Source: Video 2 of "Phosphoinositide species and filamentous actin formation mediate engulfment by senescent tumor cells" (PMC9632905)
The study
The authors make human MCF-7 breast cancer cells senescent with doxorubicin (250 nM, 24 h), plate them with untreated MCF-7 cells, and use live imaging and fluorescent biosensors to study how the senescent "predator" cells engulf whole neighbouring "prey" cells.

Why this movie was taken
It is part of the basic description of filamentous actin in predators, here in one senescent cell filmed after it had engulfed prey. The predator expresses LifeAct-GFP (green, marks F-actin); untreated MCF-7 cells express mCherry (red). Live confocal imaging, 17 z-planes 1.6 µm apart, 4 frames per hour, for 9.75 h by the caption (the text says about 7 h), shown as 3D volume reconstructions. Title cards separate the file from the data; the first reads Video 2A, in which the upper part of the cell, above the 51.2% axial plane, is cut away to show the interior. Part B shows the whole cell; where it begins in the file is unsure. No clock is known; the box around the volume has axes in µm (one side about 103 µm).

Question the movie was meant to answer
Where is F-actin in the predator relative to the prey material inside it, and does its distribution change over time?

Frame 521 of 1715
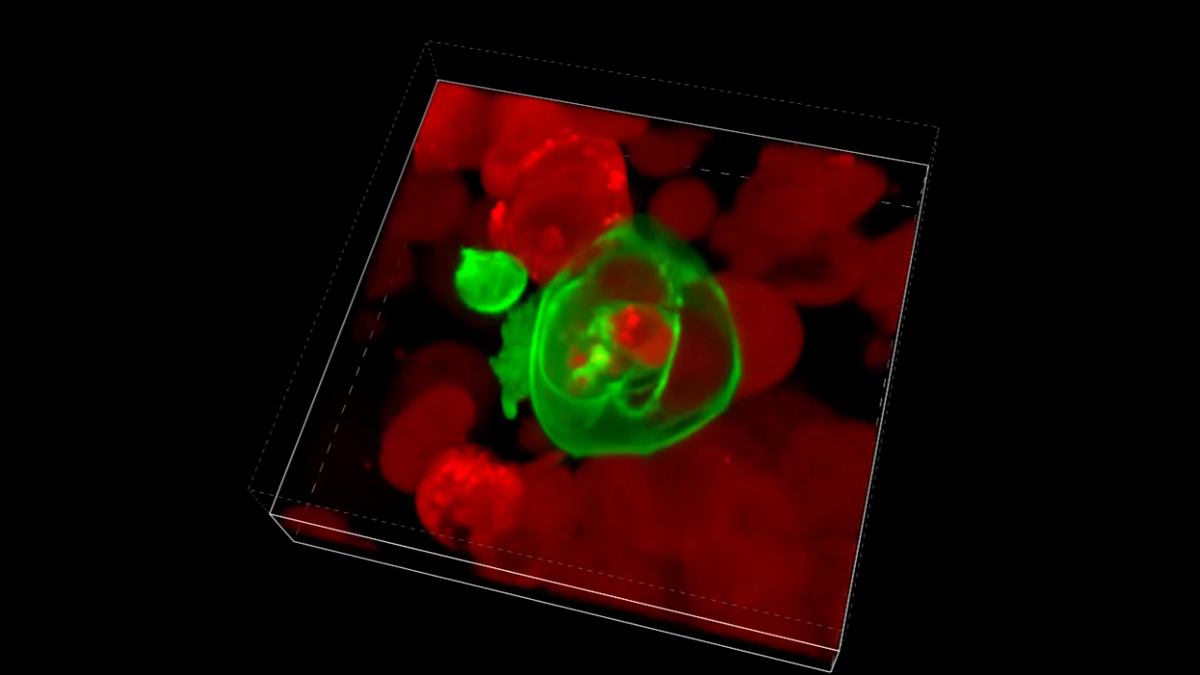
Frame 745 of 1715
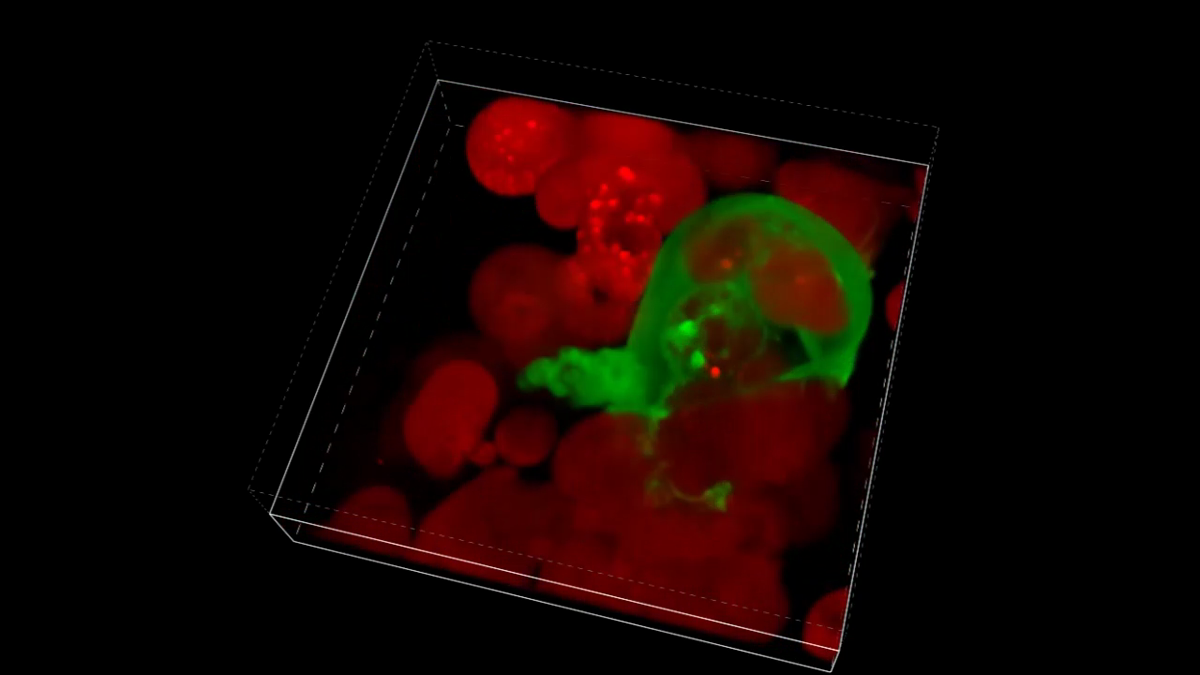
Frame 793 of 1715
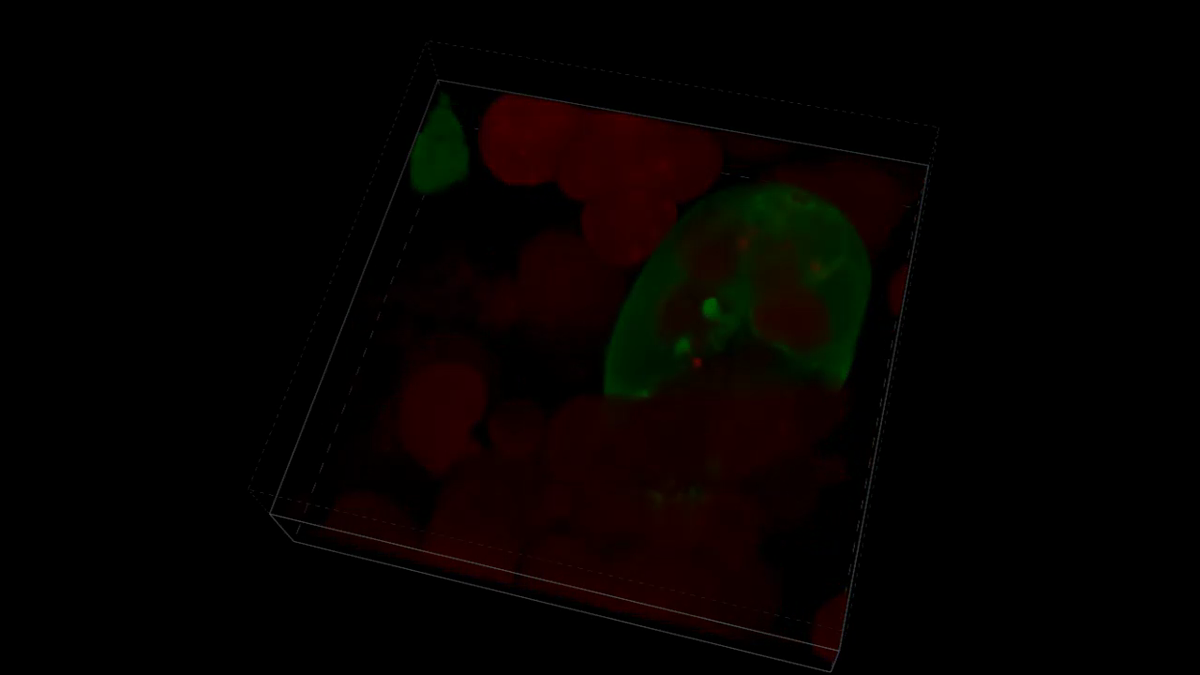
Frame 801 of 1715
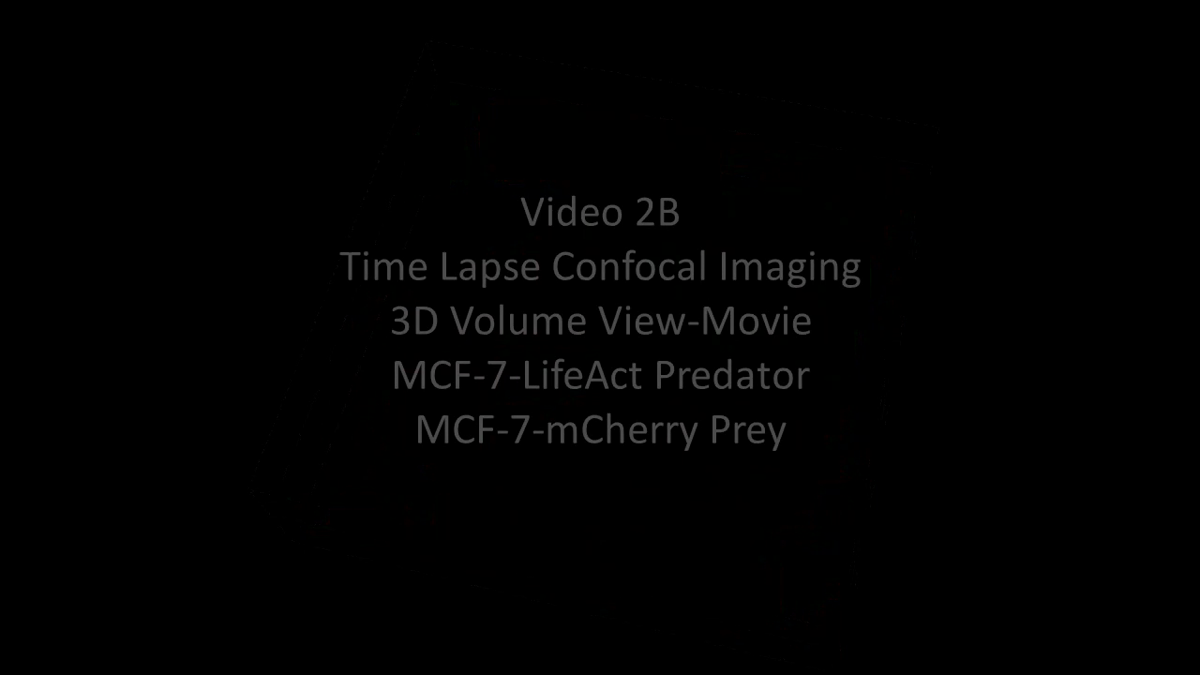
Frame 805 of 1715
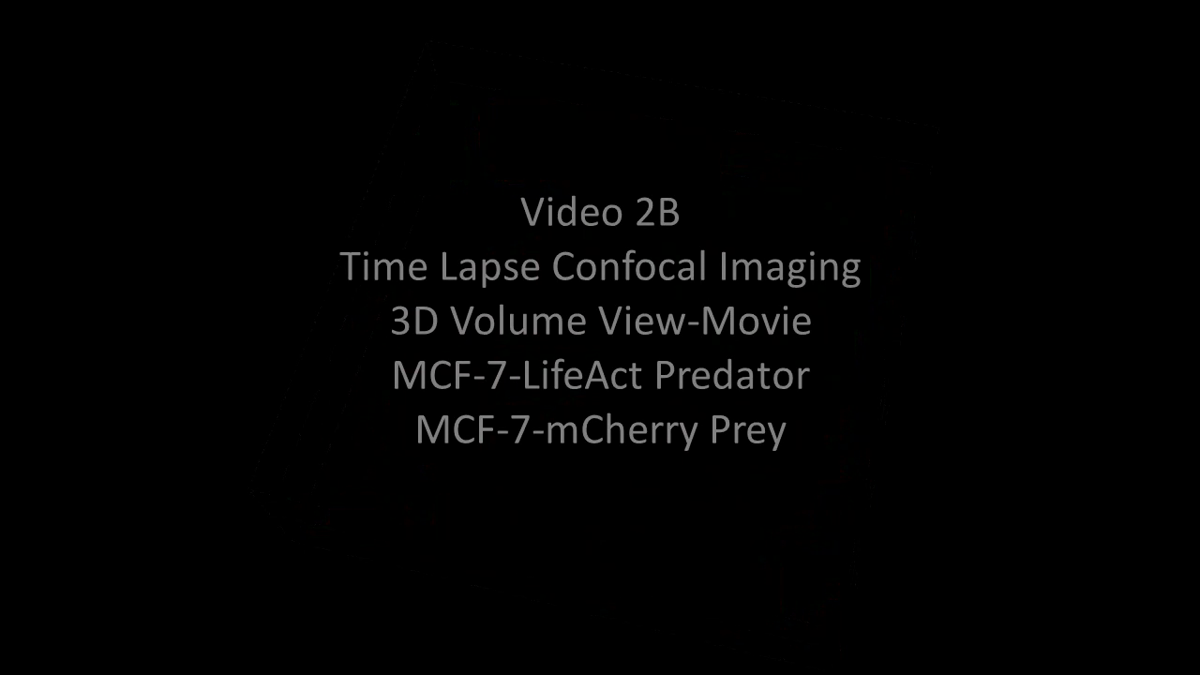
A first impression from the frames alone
Prey collapse in about one 15-minute step as the predator contracts and rounds. Seen: two prey masses survive for hours while the predator is spread. They line up into one elongated or pear-shaped body as the side lobe and spiked corner withdraw (489, 1562), then are only fragments (521, 1609). Both renderings show it, and neighbours stay bright across the step. Known: lysosomal digestion alone is usually gradual, and mCherry resists it. Inference: the predator's actomyosin contraction may crush or shear softened prey, a mechanical step in breakdown. Alternatively prey lysis may trigger the contraction, or both may be coincidental. The alignment before collapse suggests directed force on the prey.

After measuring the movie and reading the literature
Engulfed cell dims as its predator rounds up
In the one senescent cancer cell filmed, swallowed prey that was already condensed and partly in pieces elongated as its host rounded up, lost most of its bright signal over about 30 minutes, and left a dim remnant that took about another one to one and a half hours to vanish; whether the rounding caused this is untested.

Cause cannot be tested in this movie: it has one event in one cell, no myosin or death reporter and 15-minute sampling. The one available test of the proposed link, whether predator contractions predict prey loss, came out against it.

The sequence the first reader saw is there. The side lobe collapses into blebs, the prey lines up into an elongated body (A 496, B 1555), and in the next volume its brightest signal falls steeply in both renderings, 119 to 11 µm² in A and 73 to 8 in B. The clock was misread. Part A advances one volume every 15 frames and part B changes its rate, so the quoted frames span two to three volumes. Background-subtracted red in B falls 24% in the first step and 68% in two; a remnant then plateaus for four volumes and is nearly gone by 1633-1639. In A red balls persist to 586. Main loss takes about 30 minutes and completion about 1.75 hours. Neighbours stay steady and the prey does not return when the predator respreads.

Nor was the prey intact beforehand: in the whole-cell view the upper mass is beaded before the contraction. The fade of the other mass in the cutaway is weaker evidence, because total bright area in part B rose early.

For the crushing idea, contraction precedes dimming by one volume. Against it, stepwise predator area and prey brightness are uncorrelated over 19 steps (Spearman -0.00 to 0.26 at lags 0-2). Three of five contractions over 5% came with or just before a prey loss of at least 20%, two did not, and the largest had no effect. In B the body became larger and dimmer at the drop, 178 to 261 µm², suggesting loss of integrity rather than crushing, though A does not show the growth. The remnant survived over an hour in the rounded cell.

The paper already reports prey going from one large vesicle to several small ones in this video and suggests actin 'chewing'; Fig 1B shows the stages either side. It places predator rounding before digestion, and Figs 2 and 5 are too sparse to time collapse. Staged acidification and clearance of engulfed cells is known (PMC7822940). What is left is one unreplicated coincidence of rounding with the main loss; the other movie opened shows no digestion. Ordinary late breakdown is most likely (70%), contraction-driven rupture about 8-10%.

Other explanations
1. Predator contraction mechanically breaks softened prey (about 10%). Test run (part A, 19 steps to frame 526): area change against bright-prey change, Spearman -0.00 at lag 0 (p 0.99), 0.26 at lag 1 (p 0.30), 0.18 at lag 2 (p 0.48): no link. Of 5 contractions over 5%, 3 are accompanied or followed within one volume by a loss of 20% or more (346, 406, 481) and 2 are not, including the largest (-18%, 256 to 271, prey -2% then +4%); only 1 of 5 has a loss over 30%. At 481 to 496, the contraction itself, bright prey area rises 46%, then falls 35% and 51%. For it: that order, and the one-volume lead in B. Limits: cutaway area, small n, early prey may not have been soft. The source also describes predators rounded and detached at the engulfment stage, before digestion, so rounding alone need not destroy prey.
2. Prey lysis triggers contraction (about 5%). Against: visible contraction comes one volume earlier, though sampling could hide an earlier leak.
3. Rendering, depth or stack limits explain most of the loss (about 15%). For: stack about 27 µm deep, overlap, saturated reds, rise and fall of the thresholded area after 541. Against: both renderings agree, neighbours steady, no return after respreading.

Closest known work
Nearest: PMC9632905 (opened; source): same cell, same breakdown, and the idea of mechanical help from actin, but local to the phagosome. What is left as new is only the coincidence, in this one cell, of whole-predator rounding with the main prey loss.
PMC7822940 (opened, passages): entotic vacuoles acidify progressively through inner-cell death and degradation, MCF7 included; similar staged clearance, different engulfment route, no predator contraction in passages read.
PMC10669708 (opened, passages): doxorubicin-senescent MCF7 degrade engulfed cells in a large vacuole over 48 h, the vacuole persisting 12-15 h; same system, coarser timing, no contraction link in passages read.
PMC8585483 and PMC9485704 (abstracts only): actomyosin force during phagocytic uptake; different stage.
PMC6829672: guessed id of an earlier paper, not in the collection, not read.

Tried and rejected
Coupling test across part A: no correlation at lags 0-2, and the fixed-ROI version likewise (-0.26, p 0.28; 0.19, p 0.44). First predator mask filled the drawn box (discarded), replaced in a check. Part-B masks in a check include some speckled-neighbour signal, so the prey loss figures come from hand ROIs. Red outside the prey body rises (13 to 33 to 42), possibly leaked mCherry, but the ROI moves over predator haze, so not used. In-mask >150 area in A rebounds after 541 (8 to 10 to 27 to 8 µm²): the decline is not smooth. Global dimming and dropped volumes were checked and do not explain the loss. Searches returned no match to predator rounding timed to prey collapse.

